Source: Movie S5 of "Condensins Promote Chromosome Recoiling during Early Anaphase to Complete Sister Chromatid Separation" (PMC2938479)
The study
The authors mark loci on a chromosome without rDNA in living Saccharomyces cerevisiae, film them during anaphase, and test what cohesin, condensin and topoisomerase II do in sister chromatid separation.

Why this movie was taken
It is the control (wild-type SMC2+, strain T8429) for cells whose condensin subunit Smc2 carries an auxin-inducible degron. The strain also expresses osTIR1, which is part of the degron system. Cells were held in metaphase by Cdc20 depletion for 2.5 hr, then Cdc20 was re-expressed and the auxin NAA added at the same time. Green is TetR-GFP bound to tet operator arrays at three loci on the right arm of chromosome XV: near the centromere (CEN), at HIS3 (HIS) and near the telomere (TEL). All are the same colour and unlabelled in the frames. Single panel; GFP images every 4 s; playback 40 times real speed. No clock or scale bar; cell outlines are not shown.

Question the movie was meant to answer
How do the marked loci move, and how do the distances between them change, after release from metaphase in a cell with normal Smc2?

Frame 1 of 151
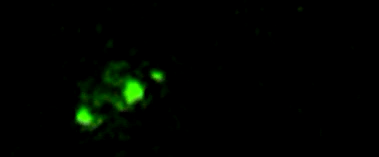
The system is one long yeast chromosome arm, chromosome XV right, replicated into two sister chromatids. TetR-GFP bound to tet operator arrays reports the arm's position near the centromere, at HIS3 and near the telomere. Cohesin rings hold the sisters together while microtubules pull their kinetochores toward opposite poles. Re-expressed Cdc20 should activate the APC/C, which destroys securin and frees separase to cleave cohesin. Topoisomerase II must still remove the DNA links between sisters, and condensin is thought to help this and to compact and recoil the stretched arms. Smc2 carries no degron here, so NAA should leave condensin intact and the movie should show normal arm segregation.

The nucleus appears to be in metaphase or very early anaphase. It holds three compact foci: a large bright one, a smaller one well apart from it, and a faint one on the opposite side. The weak haze between and around them is probably unbound TetR-GFP in the nucleoplasm. Three foci would fit three loci with sisters still paired, but in metaphase yeast spindle tension often splits sister centromeres while the arms stay joined. The faint focus could therefore be a single centromere, and the brightest could be overlapping loci. One frame cannot settle these identities; the order in which foci split and move should.

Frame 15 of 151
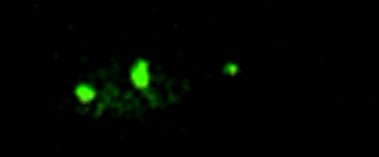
The nucleus has entered anaphase: its two outermost foci, probably the sister centromeres, move rapidly apart while the middle of the arm lags between them. Their separation grows from 1 to about 1.7 within roughly 16 s, then levels off near 1.8 by 24 s. That burst fits cohesin cleavage by separase, after which microtubules pull the centromeres poleward and the spindle lengthens. The nucleoplasmic TetR-GFP haze stretches along the same axis.

The trailing pole opens into two foci at about 20–24 s and then fuses again, so it probably holds HIS3 beside CEN: one sister's HIS3 has already followed its centromere. The central cluster resolves into two, then three foci and closes up again by the end. Those three fit the other sister's HIS3 and a pair of TELs that separate only briefly, although loci overlapping in projection could produce the same changes. The loci left behind fit arms still linked by DNA intertwines or residual cohesin, and stretched between the leading pole and midzone. Order of separation therefore appears to run from the centromere outward. The faint focus now looks more like a single centromere, as suspected.

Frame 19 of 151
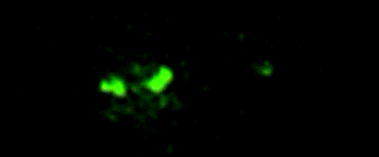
Anaphase continues at a slower pace: the outermost foci, the presumed sister centromeres, gain about 7% in separation within the first 8 s, reaching roughly 1.9 times the starting distance, then hold nearly steady. Both drift in the same direction, so the spindle seems to be shifting as a whole as well as lengthening. The lone centromere leads, well beyond the nucleoplasmic TetR-GFP haze, perhaps in a narrow nuclear extension entering the bud.

The trailing pole again shows two foci, clearly resolved, then merged, then partly resolved. The second is probably still HIS3 of that sister, and no focus is seen crossing from the central cluster, which keeps its brightness. This supports the view that HIS3 was already beside its centromere.

The central cluster keeps changing shape and falls farther behind the leading centromere, consistent with that sister's arm stretching while distal regions remain linked or have yet to recoil.

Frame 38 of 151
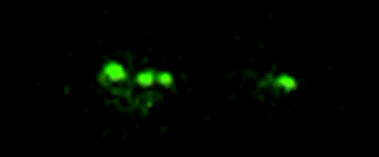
The leading sister's arm is now separating and recoiling toward its centromere. A focus, probably HIS3, buds off the central cluster by about 24 s, crosses the gap over roughly 50 s and by the end appears joined to the leading centromere in projection. Meanwhile the separation between centromeres rises by at most about 14%, near 48 s, and ends only about 8% above the start, so spindle elongation cannot account for this movement. More likely, topoisomerase II resolved DNA links holding the region back, and the stretched chromatin shortened. Condensin could drive that recoil, but only the degron strain can test this.

The trailing sister's presumed HIS3 instead loosens from its centromere, approaches the central cluster and merges with it in projection. It may later rejoin the centromere, whose focus ends large and bright.

Two central foci remain beside the trailing pole, plausibly TEL sisters starting to split, with the leading sister's TEL not yet across. TetR-GFP haze now surrounds the leading foci too, so nucleoplasm has followed the chromosomes.

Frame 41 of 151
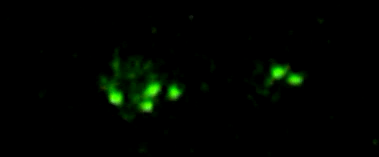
Both sister copies of all three marked loci can now be told apart, but the telomeres still lie side by side in the trailing half, so the distal arms may remain linked. Six foci are resolved, the number expected for CEN, HIS3 and TEL on two sisters: four in the trailing half and two in the leading half. The leading focus divides into a close pair, supporting the earlier reading that HIS3 had recoiled to its centromere. The focus nearest the midzone is then probably that sister's TEL, still across more than half the distance between centromeres. Its distal arm must be highly stretched, perhaps held by remaining DNA links or residual cohesin, or simply not yet recoiled.

The trailing sister's large focus also resolves, supporting HIS3's return to its centromere. The presumed HIS3 then moves away again toward the TEL region within 12 s, so this arm is still flexible and its compaction fluctuates. Centromere separation grows only about 5%, so spindle elongation contributes little. The two presumed TELs stay close together, with no clear poleward run yet.

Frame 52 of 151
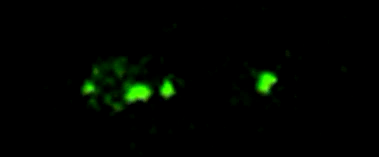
The presumed leading-sister TEL still has not crossed, and the distal arm looks nearly stalled. Its TEL stays beside the sister's, resolved at first, merged for about 24 s, then resolved again. At the end it sits farther from the trailing cluster, and its gap to the leading CEN/HIS3 mass has shortened by only about 10%. The TELs may therefore still be linked, by residual DNA intertwines or cohesin, although overlap in projection would look the same. In other yeast work, residual cohesion in early anaphase stretches chromosome arms in this way [PMC4755758].

Proximally, the leading CEN and HIS3 stay together as one compact mass, so that recoil has held. The trailing HIS3 returns close to its centromere for about 16 s, then drifts back and merges with the presumed TEL, so this arm still extends and shortens reversibly.

Centromere separation dips slightly and recovers, with no net elongation. Both poles shift toward the trailing side, probably as the spindle moves through the bud neck, a motion dynein can drive in yeast; drift of the whole cell could look similar.

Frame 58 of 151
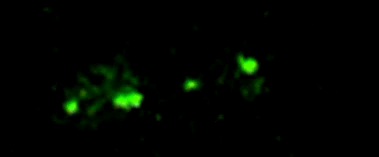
The sister telomeres have now come clearly apart, and the leading sister's presumed TEL is recoiling toward its centromere. Its gap to the leading CEN/HIS3 mass shortens by about 40%, mostly in one jump of about 4 s, then more slowly, with small reversals. The centromeres gain almost no separation, so chromatin shortening, not spindle elongation, moves this TEL. The pause and sudden run suggest release of a last link, either a DNA intertwine resolved by topoisomerase II or residual cohesin. The stretched arm's elasticity, perhaps aided by condensin, would then pull it in. The near-stall noted earlier was therefore temporary.

The leading TEL now lies between the two patches of nucleoplasmic TetR-GFP, probably in the narrow nuclear bridge, and has not yet reached its centromere.

The trailing TEL stays at nearly the same distance from its centromere, so separation produces no matching recoil there. HIS3 between them moves centromere-ward, then returns beside TEL, showing that this arm remains flexible.

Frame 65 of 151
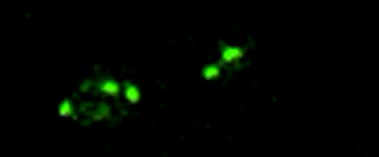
The leading sister's arm keeps recoiling, and the two copies of chromosome XV right now lie in separate nuclear lobes. The leading TEL closes a little over half its remaining gap to its centromere within about 12 s, then holds within small fluctuations, leaving the presumed nuclear bridge and reaching the edge of that lobe's nucleoplasmic haze. The centromeres do not move farther apart, so the roughly 40% gain in TEL–TEL separation reflects chromatin shortening, as expected of an elastic arm after its last link is released. Condensin could aid this, but only the degron strain can test it.

At about 8 s the leading mass briefly splits, so all six foci resolve in CEN–HIS3–TEL order on each side, supporting these identities.

The trailing TEL stays across its lobe from CEN with only reversible fluctuations, while HIS3 wanders to mid-arm and back toward TEL. This arm may be relaxed rather than stretched: yeast telomeres often associate with the nuclear envelope, far from centromeres on long arms, though tethering here is a guess.

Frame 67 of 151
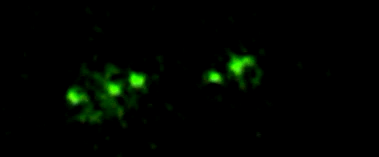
Both sister arms hold their separated state over these 8 s, with no sign that the telomeres are being drawn back together. The centromeres stay the same distance apart within a few percent, and the TEL–TEL gap shows no clear trend. No further poleward run of TEL occurs; the leading arm is pausing, still open, rather than fully recoiled.

Within the leading lobe, the compact mass opens again into two foci, probably HIS3 nearer TEL and a fainter CEN beyond it. All six foci are therefore visible again in the same order, though the faint one lies close to the nucleoplasmic TetR-GFP haze. TEL does not move closer to CEN.

In the trailing lobe, HIS3 comes about 15% nearer CEN, mainly as CEN shifts inward, while TEL stays across the lobe. This is within earlier fluctuations, so it probably reflects chromatin mobility rather than compaction.

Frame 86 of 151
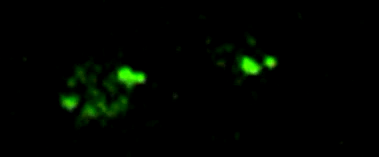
The leading sister's arm first re-extends, then recoils further while the spindle slowly elongates. In the first 4 s CEN moves poleward, the three loci spread into a row and the CEN–TEL distance grows by about 40%, staying there until about 16 s. The presumed TEL then reaches HIS3 and joins it in projection by about 24 s. By about 40 s its distance to CEN is roughly half the re-extended value and about one-third below the starting one, after which it holds. The gap shrinks even as CEN moves poleward, so TEL is moving through chromatin shortening as well as being carried by the spindle. Pull on the centromere against a lagging distal arm could explain the brief stretch.

The centromeres move about 15% farther apart over 76 s, a modest but sustained gain that fits slow anaphase B, in which motors slide interpolar microtubules apart. The sister TELs end much farther apart.

The trailing arm behaves differently: HIS3 joins TEL within about 20 s and then resolves from it only intermittently, while CEN stays across the lobe. With the telomeres far apart, sister linkage is unlikely to hold this arm extended. Its layout more likely reflects CEN held at the spindle pole and distal chromatin across the nucleus, perhaps at the envelope.

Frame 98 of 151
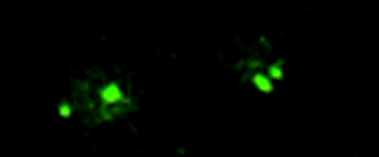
The leading sister's arm packs down at its pole while the spindle lengthens slowly; the trailing arm stays open until the last few seconds. The centromeres separate by only about 5% over 48 s, fitting a slow tail of anaphase B.

The leading arm is now very compact. Its three loci collapse into nearly one mass at about 32 s, then briefly resolve as a tight triangle rather than a line, as expected of slack, folded chromatin rather than a stretched thread. Which focus is HIS3 or TEL can no longer be told.

The trailing HIS3 and TEL are mostly fused, far from CEN, but they part clearly at about 20 s and again near 28 s, so the distal arm stays flexible. At 44 s one focus, which could be HIS3, leads inward while the other stays at the edge of the lobe, and at 48 s the second has joined it. The fused mass ends about 20–25% nearer CEN than at the start. That could be delayed recoil, perhaps aided by condensin, or ordinary chromatin movement; two time points cannot decide. The mass now projects over the interior of the nucleoplasmic TetR-GFP haze, so my suggestion that the envelope holds TEL across the lobe is weaker, though a locus on the near or far surface could look the same.

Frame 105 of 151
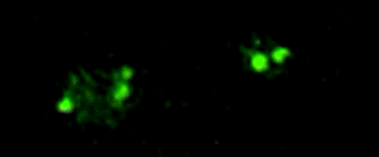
The trailing arm re-extends across its nuclear lobe, so its inward move at the end of the last interval was probably reversible chromatin motion, not the delayed recoil I suggested. From about 8 to 20 s the HIS3/TEL mass moves steadily away from CEN, and by 20–24 s their gap is about 30% wider than at the start. HIS3 and TEL resolve, merge and resolve again, so the distal chromatin stays flexible. Both again lie at the edge of the TetR-GFP haze opposite CEN, which keeps peripheral anchoring of TEL possible but does not demonstrate it.

The leading arm stays compact. Its loci fuse into one mass at about 12 s, then reopen into a close pair, with the larger focus probably holding two loci. This shows local fluctuation, with no lasting loss of compaction.

The centromeres separate by only about 3% over 28 s, so spindle elongation is nearly flat and cannot explain the trailing arm's extension. The sisters therefore remain fully separated, but the two arms differ in layout within the same cell, even with condensin presumably intact.

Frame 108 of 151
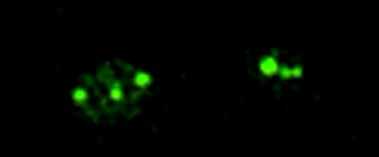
The trailing sister's arm opens while its ends stay apart: the presumed HIS3 leaves TEL and moves to mid-arm, about 40% nearer CEN. HIS3 and TEL are fused at 4 s, clearly separate by 8 s, and remain so at 12 s. CEN and TEL stay on opposite sides of the nuclear lobe, with no lasting change in their distance. This looks like mid-arm chromatin moving between two more constrained ends, as in earlier excursions, rather than arm-wide recoil.

The leading arm fuses into one mass at 4 s, then reopens into a large focus and a smaller one poleward of it that looks doubled at 12 s. The large focus is about twice the size of any single locus resolved in the trailing lobe, so it probably still holds two loci. The doubled small focus is then more likely one locus that moved during the exposure than two, and the leading CEN, HIS3 and TEL cannot be assigned here.

The centromeres gain no distance: the sisters stay separated, and spindle elongation contributes nothing detectable here.

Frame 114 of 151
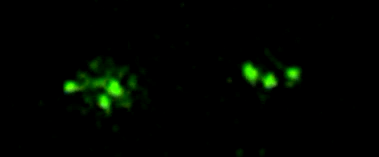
The two sister arms change extension in opposite directions within the same cell. The trailing arm shortens: its presumed TEL holds across the lobe from CEN until 8 s, then moves inward, cutting the CEN–TEL distance by about one-third by 24 s. TEL merges with HIS3 at 16 s and they separate again by 24 s, so which is which is now uncertain. My picture of CEN and TEL as two constrained ends is therefore weakened, though TEL could still slide along the envelope above or below the focal plane. This may be recoil, but earlier inward moves reversed.

The leading arm packs tightly by 12–16 s, then opens over the last 8 s into three clearly separate foci spanning roughly half again their starting distance. Its large focus divides at 8 s, which supports the view that it held two loci.

The outermost foci, presumed CENs, gain only 2–3% in separation, so spindle elongation explains neither change. The loci look mobile on slack chromatin, probably without a renewed sister link.

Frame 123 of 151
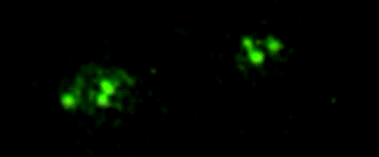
Both sister arms end this 36 s compact within their own nuclear lobes, while the segregation axis swings and lengthening stops. The trailing arm holds its recent shortening: the HIS3/TEL foci fuse by 4 s, stay inside the nucleoplasmic TetR-GFP haze and resolve again at the end, with little further change from CEN. Earlier inward moves reversed within about 20 s, so delayed recoil, perhaps condensin-aided, is now more plausible, though unproven.

The leading arm folds from a row into an open triangle by 20–24 s, then tightens until its widest spacing is about 40% below the start. This fits slack, mobile chromatin, but the reshuffling makes its CEN, HIS3 and TEL impossible to tell apart.

The whole leading set shifts sideways, tilting the inter-lobe axis by roughly 10–15°, while the distance between lobes barely changes. Astral microtubules pulling or pushing on that pole could cause this, as could a spindle that is bending or starting to disassemble; tilt out of the focal plane could hide some lengthening.

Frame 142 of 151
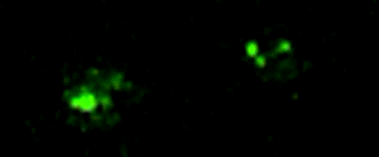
The trailing sister's arm ends at its most compact since separation, reached in steps with one reversal rather than by steady recoil. The fused HIS3/TEL mass first moves back out, about 40% farther from CEN by 12 s, so its earlier shortening was not yet stable. That re-extension is gone by about 20–24 s. From about 32 s the mass swings around the nuclear lobe at or below its starting distance from CEN, reaching the edge of the nucleoplasmic TetR-GFP haze by 64 s. By 68 s it touches the presumed CEN in projection, at less than half the starting distance, and by 76 s the two have merged. The overall trend is inward, which fits slow recoil of slack, mobile chromatin; condensin-aided compaction may contribute, but the final approach is too recent to call stable.

The leading arm loosens: its widest spacing peaks about 60% above the start at 60 s and ends about one-quarter to one-third above it. Two foci mostly pair and separate opposite a lone outer one.

The distance between outermost foci rises by nearly 10% until about 52 s, then falls almost back, and the axis tilt also swings back and forth. This suggests spindle-pole or nuclear movement, without sustained elongation.

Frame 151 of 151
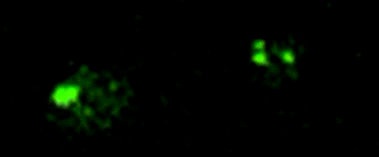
The trailing sister's arm holds its compact state for the whole 36 s. CEN, HIS3 and TEL stay in one mass in projection, which opens briefly into a dumbbell at about 28 s and closes again by 36 s. From 4 s the mass sits at the poleward edge of the nucleoplasmic TetR-GFP haze, where CEN would be held by the spindle pole. The distal arm has therefore probably come in to CEN. This strengthens the case for delayed recoil, perhaps condensin-aided, although an earlier, partial shortening lasted at least as long and then reversed.

In the leading lobe, two foci stay on the midzone side, fusing at about 8 s and again at about 20–32 s, then resolving, while the outer one, possibly CEN, remains apart. The widest spacing rises by about one-third at 16 s and falls back, so this arm now spans more than the trailing one. This fits mobile, slack chromatin.

The nuclear lobes themselves move only about 4–5% farther apart, within earlier swings, so renewed elongation is uncertain. The movie ends with the sisters fully separated: TEL parted last, and each arm shortened at its own pace. The leading one shortened first but did not stay as tight.

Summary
This system separates two sister copies of chromosome XV right by cutting their cohesin, pulling their centromeres apart on the spindle and then retrieving the long arms. TetR-GFP shows arm position only; separase, topoisomerase II and condensin activity are inferred from other work. Within about 24 s the presumed centromeres moved rapidly apart, from 1 to about 1.8 times their starting distance. The trailing HIS3 was already beside its centromere, while the leading HIS3 and both telomeres lagged. Between about 96 and 148 s, the leading HIS3 crossed to its centromere. The telomeres stayed close, merging and resolving, until about 208 s, then jumped apart within one 4 s exposure. The leading TEL recoiled in runs and pauses, with one brief re-extension, and was near its centromere by about 304 s. Slow spindle elongation brought the outermost foci to about 2.6 times their starting distance by about 416 s, with little added later. The trailing arm stayed open across its nuclear lobe until about 430 s. It then shortened in steps, with one reversal, and was compact from about 556 s to the end.

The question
The movie answers partly. After release, the loci probably part in the order CEN, HIS3, TEL. CEN–CEN distance rises fast (frames 1–7), then slowly. The leading CEN–TEL distance becomes very large (frame 41), falls to just over one-quarter of that by frame 67, rebounds to over one-third (frames 68–71) and reaches about one-sixth by frame 77. The leading arm later reopens, its widest spacing reaching over one-third of the maximum near frames 114–116 and 146. Trailing CEN–TEL distance changes little, apart from brief dips, until about frame 110. It then falls to about two-thirds (frames 112–124), one-half (131–139) and one-quarter (140 onward). Frames 41, 60 and 69 show six foci; frames 53–54 show the telomeres jumping apart. Identities rest on order alone, foci overlap in projection, and this is one cell. A control alone cannot show what condensin does. In the paper's smc2-aid cell (Movie S6), also a single cell, the leading centromere stays alone in its lobe and no arm focus joins it by the end, so the leading arm's recoil is the clearest difference between the two movies. In other yeast work, too, arms stretch at anaphase onset and contract later, and an smc2 mutant fails to contract them fully [PMC4755758].

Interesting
1. The sister arms shorten at different times, the leading one about four minutes earlier, yet the trailing arm ends the tighter of the two. Links may break asymmetrically, or only the leading arm may be stretched enough to recoil. Mother and bud chromatids are known not to be directly comparable [PMC4755758], though which lobe is the bud is not shown here. The difference is clear in this cell, but its generality is unknown. Score many cells with differently coloured loci and a bud-neck marker.

2. The leading TEL recoils by sudden runs and pauses (frames 52–86), including one jump within about 4 s (frames 53–54) and a brief re-extension (frames 68–71). Successive release of links, drag in the nuclear bridge, or renewed pull on the centromere could cause this. Confidence is moderate for the movement, low for the cause. Combine faster 3D imaging with topoisomerase II inactivation after anaphase onset, and a nuclear-envelope marker.

3. The leading centromere runs ahead of nucleoplasmic TetR-GFP (frame 19), and its lobe later shows less haze. The spindle may push a thin nuclear extension ahead, with nucleoplasm filling it later and unequally. Confidence is low, because haze is near background. Image a nuclear-pore protein, Spc42 and a free nuclear fluorophore together.

